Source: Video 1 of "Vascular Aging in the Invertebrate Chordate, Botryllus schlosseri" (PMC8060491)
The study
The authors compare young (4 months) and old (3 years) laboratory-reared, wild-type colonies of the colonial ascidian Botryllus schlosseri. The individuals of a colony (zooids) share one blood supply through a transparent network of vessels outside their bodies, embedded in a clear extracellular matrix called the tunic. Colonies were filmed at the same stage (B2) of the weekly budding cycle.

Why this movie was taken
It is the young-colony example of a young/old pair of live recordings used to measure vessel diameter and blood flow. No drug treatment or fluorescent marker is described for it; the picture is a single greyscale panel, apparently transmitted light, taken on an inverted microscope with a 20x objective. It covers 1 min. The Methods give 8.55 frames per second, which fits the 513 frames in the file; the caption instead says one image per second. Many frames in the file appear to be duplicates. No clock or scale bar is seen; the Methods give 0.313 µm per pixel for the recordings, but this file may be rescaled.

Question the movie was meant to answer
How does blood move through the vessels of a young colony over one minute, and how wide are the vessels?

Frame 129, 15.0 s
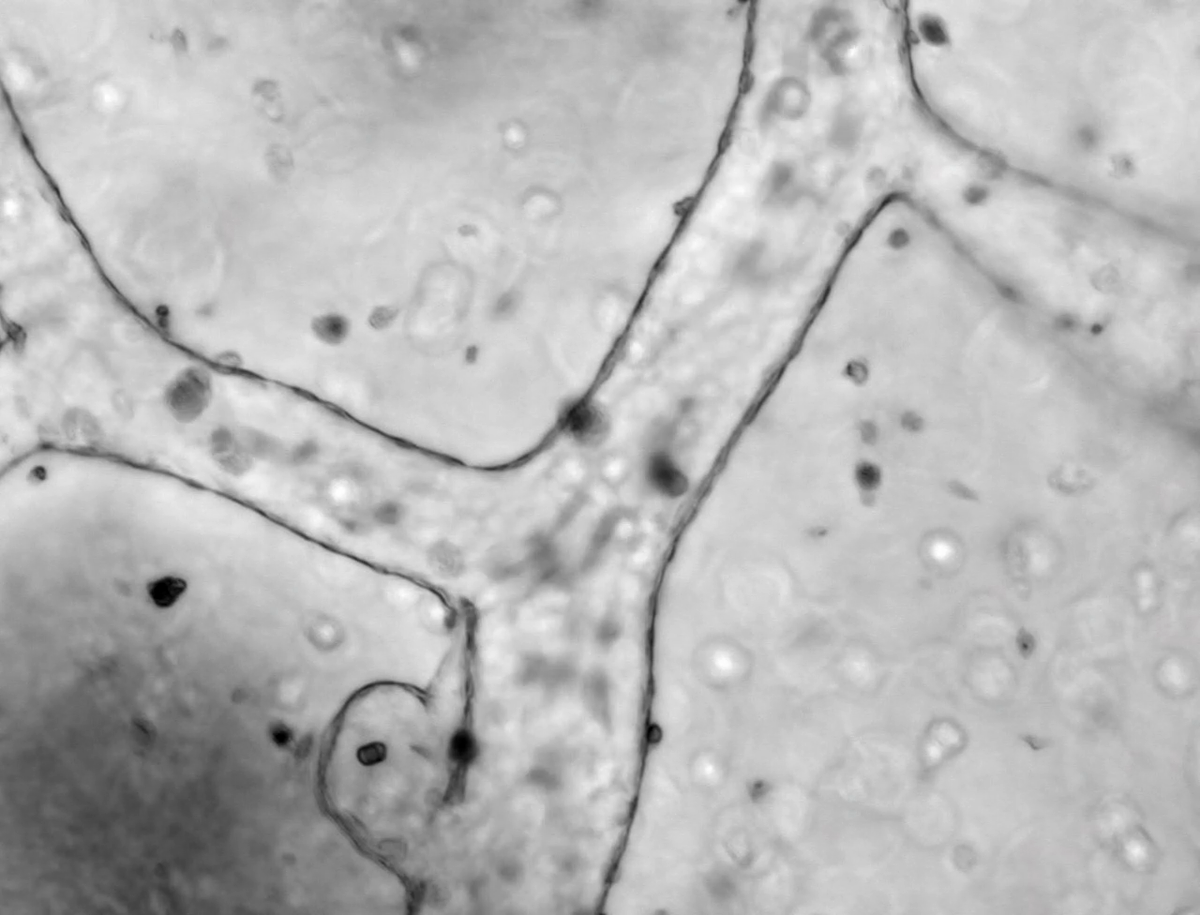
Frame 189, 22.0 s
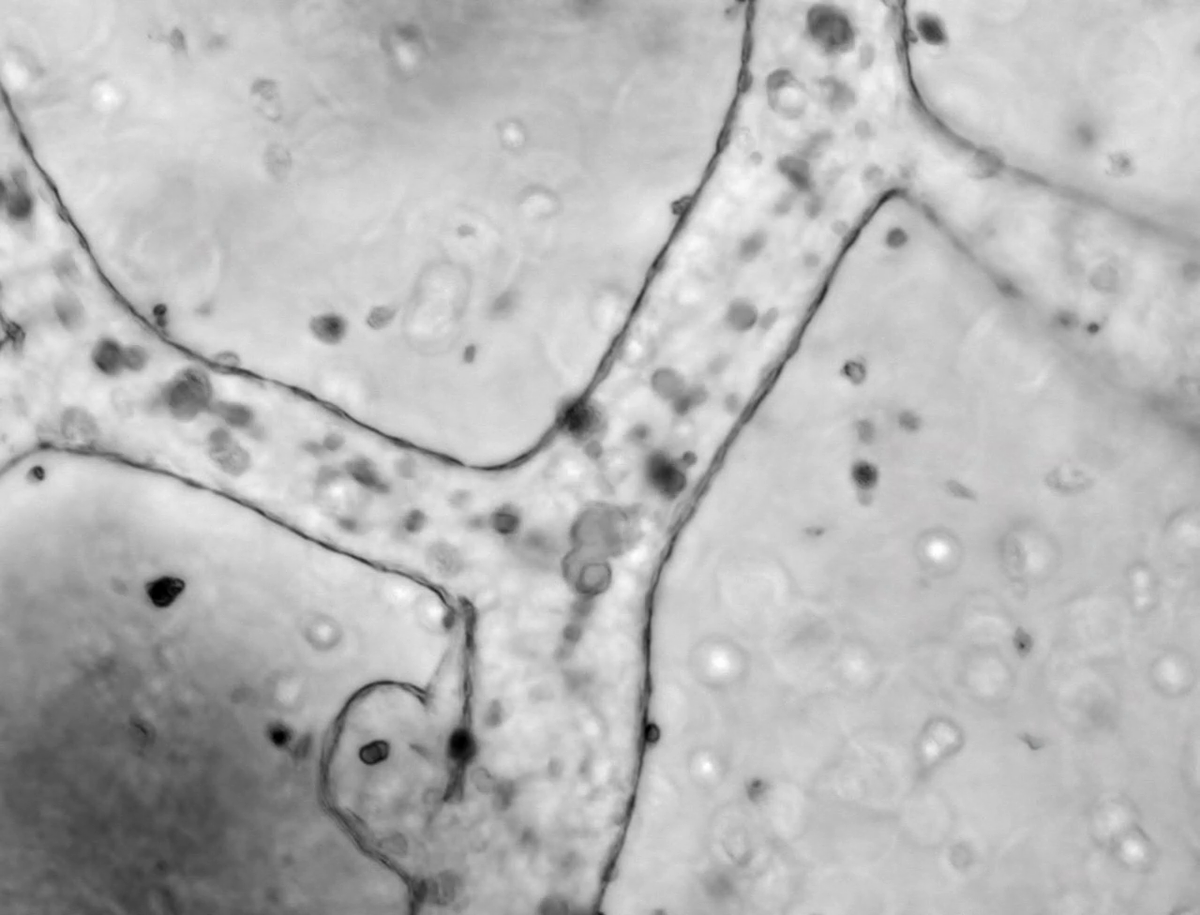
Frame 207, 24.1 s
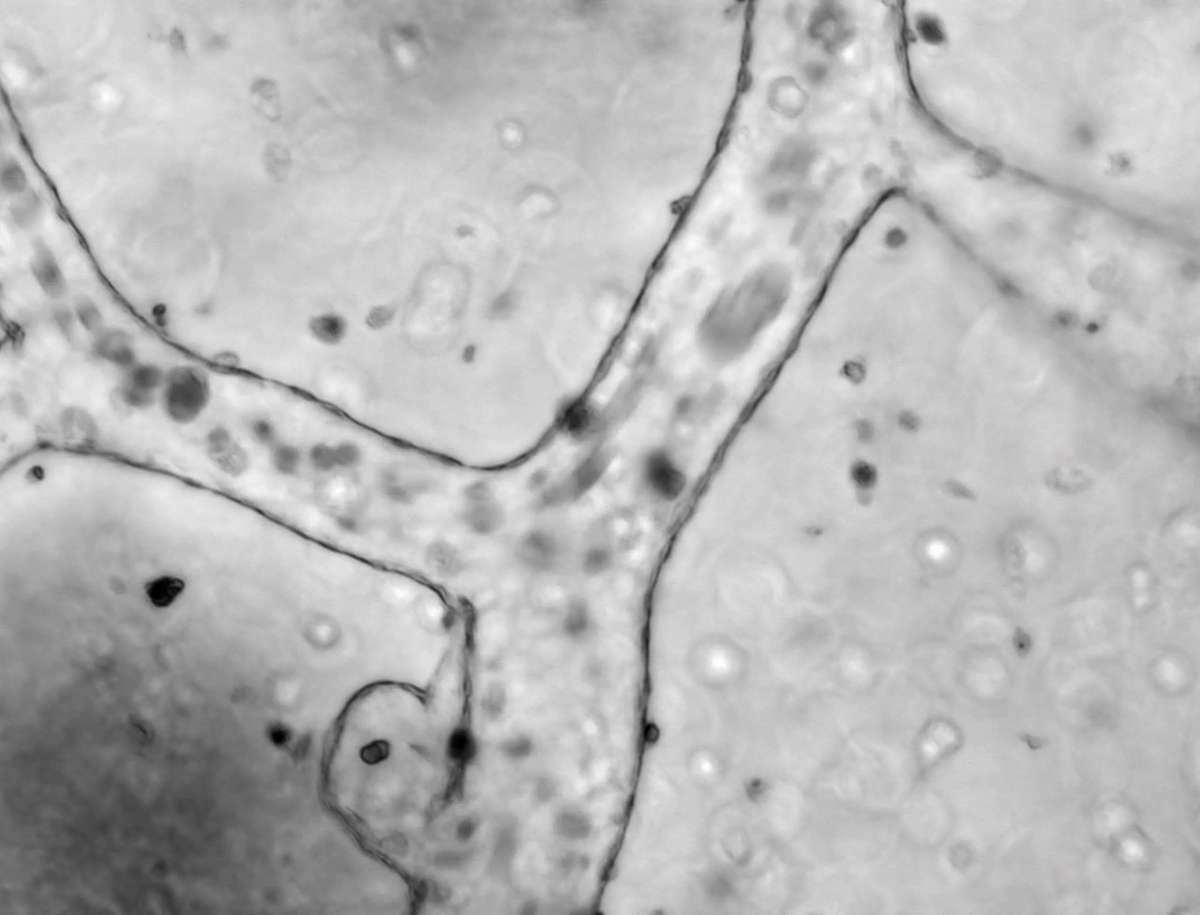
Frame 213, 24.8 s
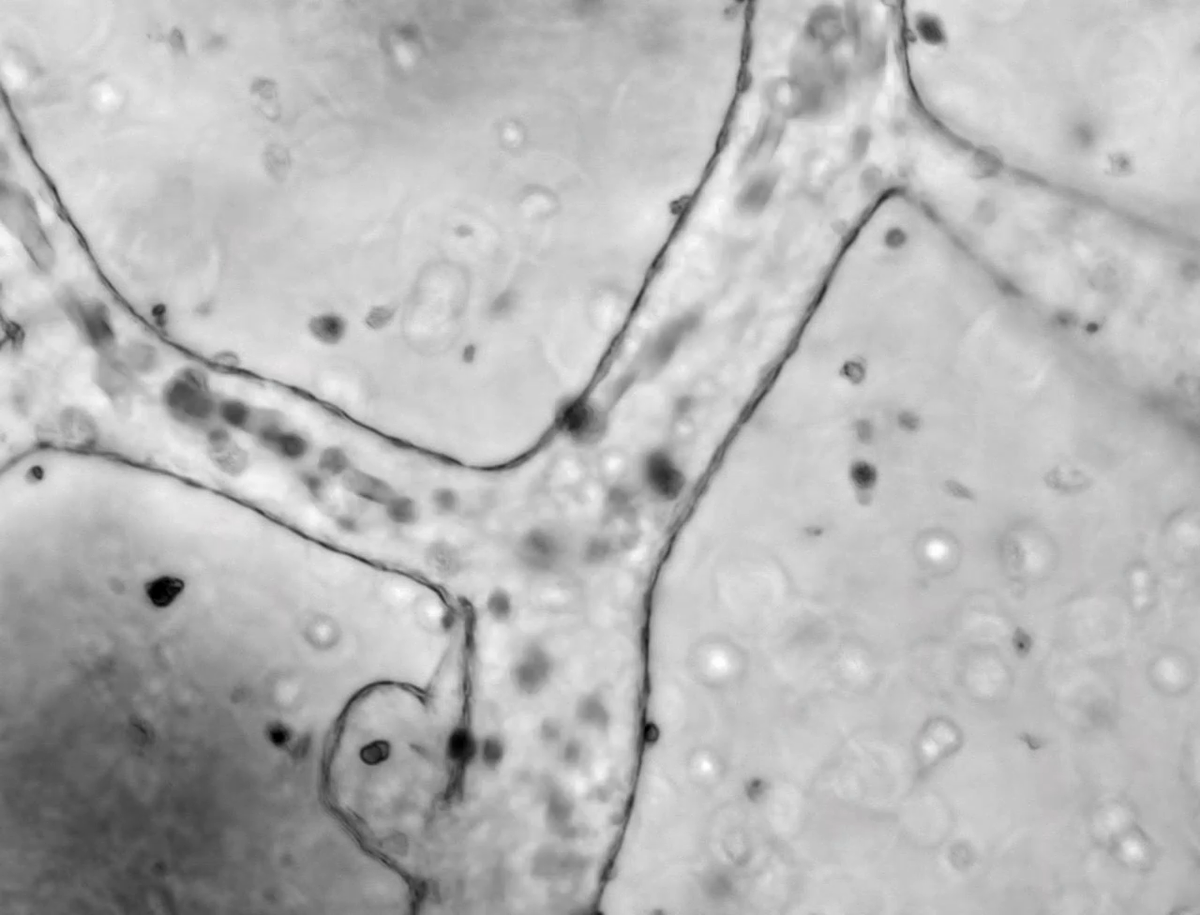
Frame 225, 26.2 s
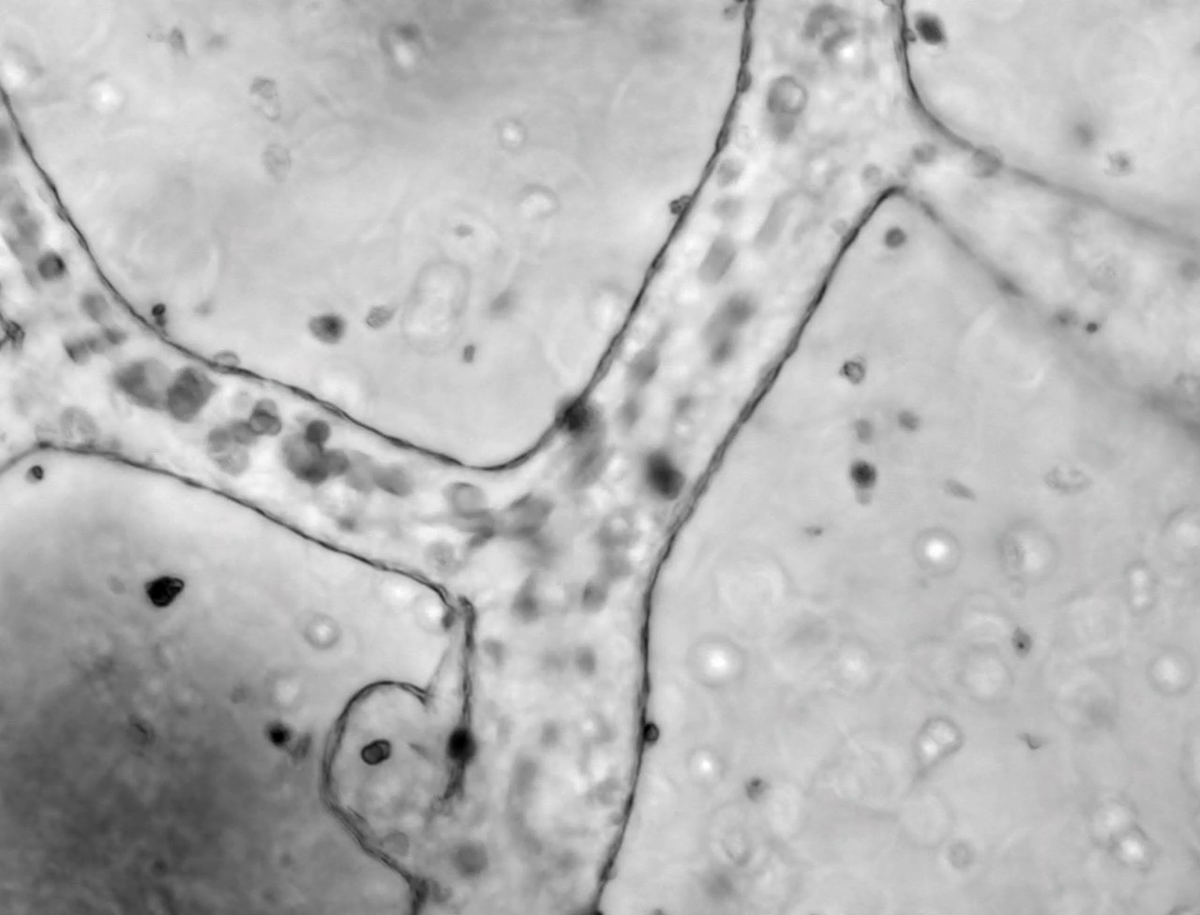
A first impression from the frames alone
Abrupt whole-junction reversals begin together with a jerk of the tunic, four times in one minute. Seen: the main stream turns near 7.7, 28.0, 36.8 and 49.0 s and turns back within about 2-5 s. Tunic cells and walls jerk by about 1-3 µm at each onset, and move less at the turns back. Known: tunicate hearts usually reverse only every one to three minutes, so four brief reversals in a minute are unusual for a single heart. Inference: an episodic squeeze of contracting tissue, perhaps zooid bodies closing their siphons, overrides the heart-driven direction, and blood turns back on relaxation. The intervals are irregular, about 20, 9 and 12 s. If so, behavioural muscle contraction helps mix blood through the shared circulation, and speed measurements would depend on behaviour as well as on heart and vessel condition.

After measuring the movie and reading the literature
Sea squirt blood reverses as surrounding tissue twitches
In one young colony of the sea squirt Botryllus, filmed for one minute, shared blood turned back abruptly four times, each time as the surrounding tissue twitched; the twitch and the turn are seen, but what caused them was outside the view, and an old colony showed the pairing clearly only once.

Botryllus zooids share blood through vessels lying in a soft tunic. The first reader noted that blood in this young colony turned back four times in a minute and that the tunic jerked each time. Both are seen, in one recording. In a tunic patch away from the vessels, eight jerks stand out, and all four named reversals have one. Counting every reversal, a jerk accompanies four of five in the right limb, four of six in the stem and four of six in the left limb, more than shifted controls give. No frames are duplicated. In three of the four the tissue deforms; at 36.7 s a rigid shift is not excluded.

The description needs trimming. Jerks also accompany forward surges at 32.4 and 46.2 s. The left limb does not reverse at 49 s. The jerk at 34.7 s has no main-stream flow step, and reversals at 21.2 and 55.7 s have no jerk. Turns back are less often paired: two of five, three of five and none of six. Six of eight jerks coincide with a flow step in the right limb, of either sign.

The cause is untested. No siphon or heart was filmed with the vessel, and neither jerk nor flow clearly leads. I infer a contraction elsewhere, superimposed on continuing pumping: reversed flow fades over 2-3 s in at least two events, and a 1.4-1.5 Hz left-limb pulse keeps its rate through the longest reversal. Local vessel walls barely change width. Irregular siphon closures and pulling through the tunic are documented in this species, so zooid muscle is the likeliest source, at about even odds. Ampullae or interacting hearts remain possible. The old-colony movie mostly goes against a general rule: only one of eight jerks clearly coincides with a flow change, a stall, and several stops have no jerk.

The reversals are not new to the paper. Its Fig. 2A young kymograph is the right limb of this recording, and the authors arrow the reversal at 38 s. Supplementary Fig. 1B has almost no points during the fast phases of the other three, probably through its correlation threshold. Neither the tunic jerks nor a cause appears in the passages read. What is left as new is the coincidence of jerks and flow steps.

This is a sound but modest observation. Filming siphons together with vessels, with curare, which spares heartbeat and ampullar rhythm, would settle it. Older circulation papers were not readable here and may already describe it.

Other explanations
1. AMPULLA OR VESSEL CONTRACTION (about 20%). For: ampullae contract synchronously and move the tunic. Against: the known rhythm is slow, about 0.01 Hz (about 30 s), while these jerks last under 1 s at irregular intervals. Local vessel width changes by at most about 1 px at each event, on a slow narrowing of about 6-8 px over the minute in the left and right limbs, so these walls are not the pump. Fast contractions of excitable vessel epithelium (Mackie & Singla 1983, cited) are not excluded.

2. HEART REVERSAL IN ONE OR SEVERAL HEARTS (about 15%, including mixtures). For: interference among hearts could give brief reversals and would fit 21.2 and 55.7 s without a jerk; pulse frequencies differ between limbs (left 1.37, stem and right 1.69 Hz at 50-59 s). Against: does not explain the simultaneous tissue jerk, the decay or the continuing left-limb pulse. In a solitary ascidian hearts reverse every few minutes.

3. STAGE MOVEMENT, VIBRATION OR FILM ARTEFACT (about 8%). For: at 36.7 s rigid movement is not excluded. Against: deformation in the other three, sustained flow change, no duplicate frames. A tap can provoke siphon closure, but only after about 1 s; here jerk and flow change are simultaneous.

4. FLOW CHANGE PUSHING THE TISSUE (about 7%). Timing cannot exclude it. Against: local vessel width hardly changes at onset, and the 34.7 s jerk has no main-stream flow step.

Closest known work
NEAREST: PMC8060491 (source; opened): same recording, reversal arrowed in Fig. 2A; no tunic movement and no cause. Left as new: the coincidence in time of flow steps with tunic jerks, in this one recording.

PMC9720745 (opened): B. schlosseri; spontaneous irregular siphon closures, sometimes synchronous; contraction of one zooid can pull neighbours through the tunic; ampullar contraction at about 0.01 Hz moves the tunic. Differs: blood flow not measured in the passages read.

PMC13596531 (opened as passages): curare stops siphon movements while heartbeat and ampullar rhythm continue, so it offers a direct test. Differs: blood flow not measured in the passages read.

PMC4173039 (opened as passages): after vessel ablation Botryllus blood flow stops together with zooid contraction for about 1 h. Same pairing, but after injury.

PMC5160921 (opened as passages): solitary Corella; heart and flow reverse about every 4 min; no body contractions seen. It cites work on vascular volume after 'squirts' in another ascidian.

Mukai 1978, Mackie & Singla 1983 and De Santo & Dudley 1969 are known here only as citations in PMC9720745, were not opened, and may already describe contraction-driven flow.

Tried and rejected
First centre lines were misplaced by the contact-sheet title offset and redrawn. Local vessel constriction at the events: at most about 1 px, none consistent; the upper-right branch transect and stem steps after 54 s failed to track. Lag: cross-correlation puts flow 1-2 frames ahead in two limbs and gives no clear lag in the stem; raw frames show simultaneity and smoothing limits this. Common-shift removal leaves no jerk above threshold at 36.7 or 46.1 s. Brightness of the dark lower-left body shifts at several events but is confounded with movement. Patches disturbed by passing cells ('wallspots'; the branch patch in Video 2) were dropped as jerk evidence.

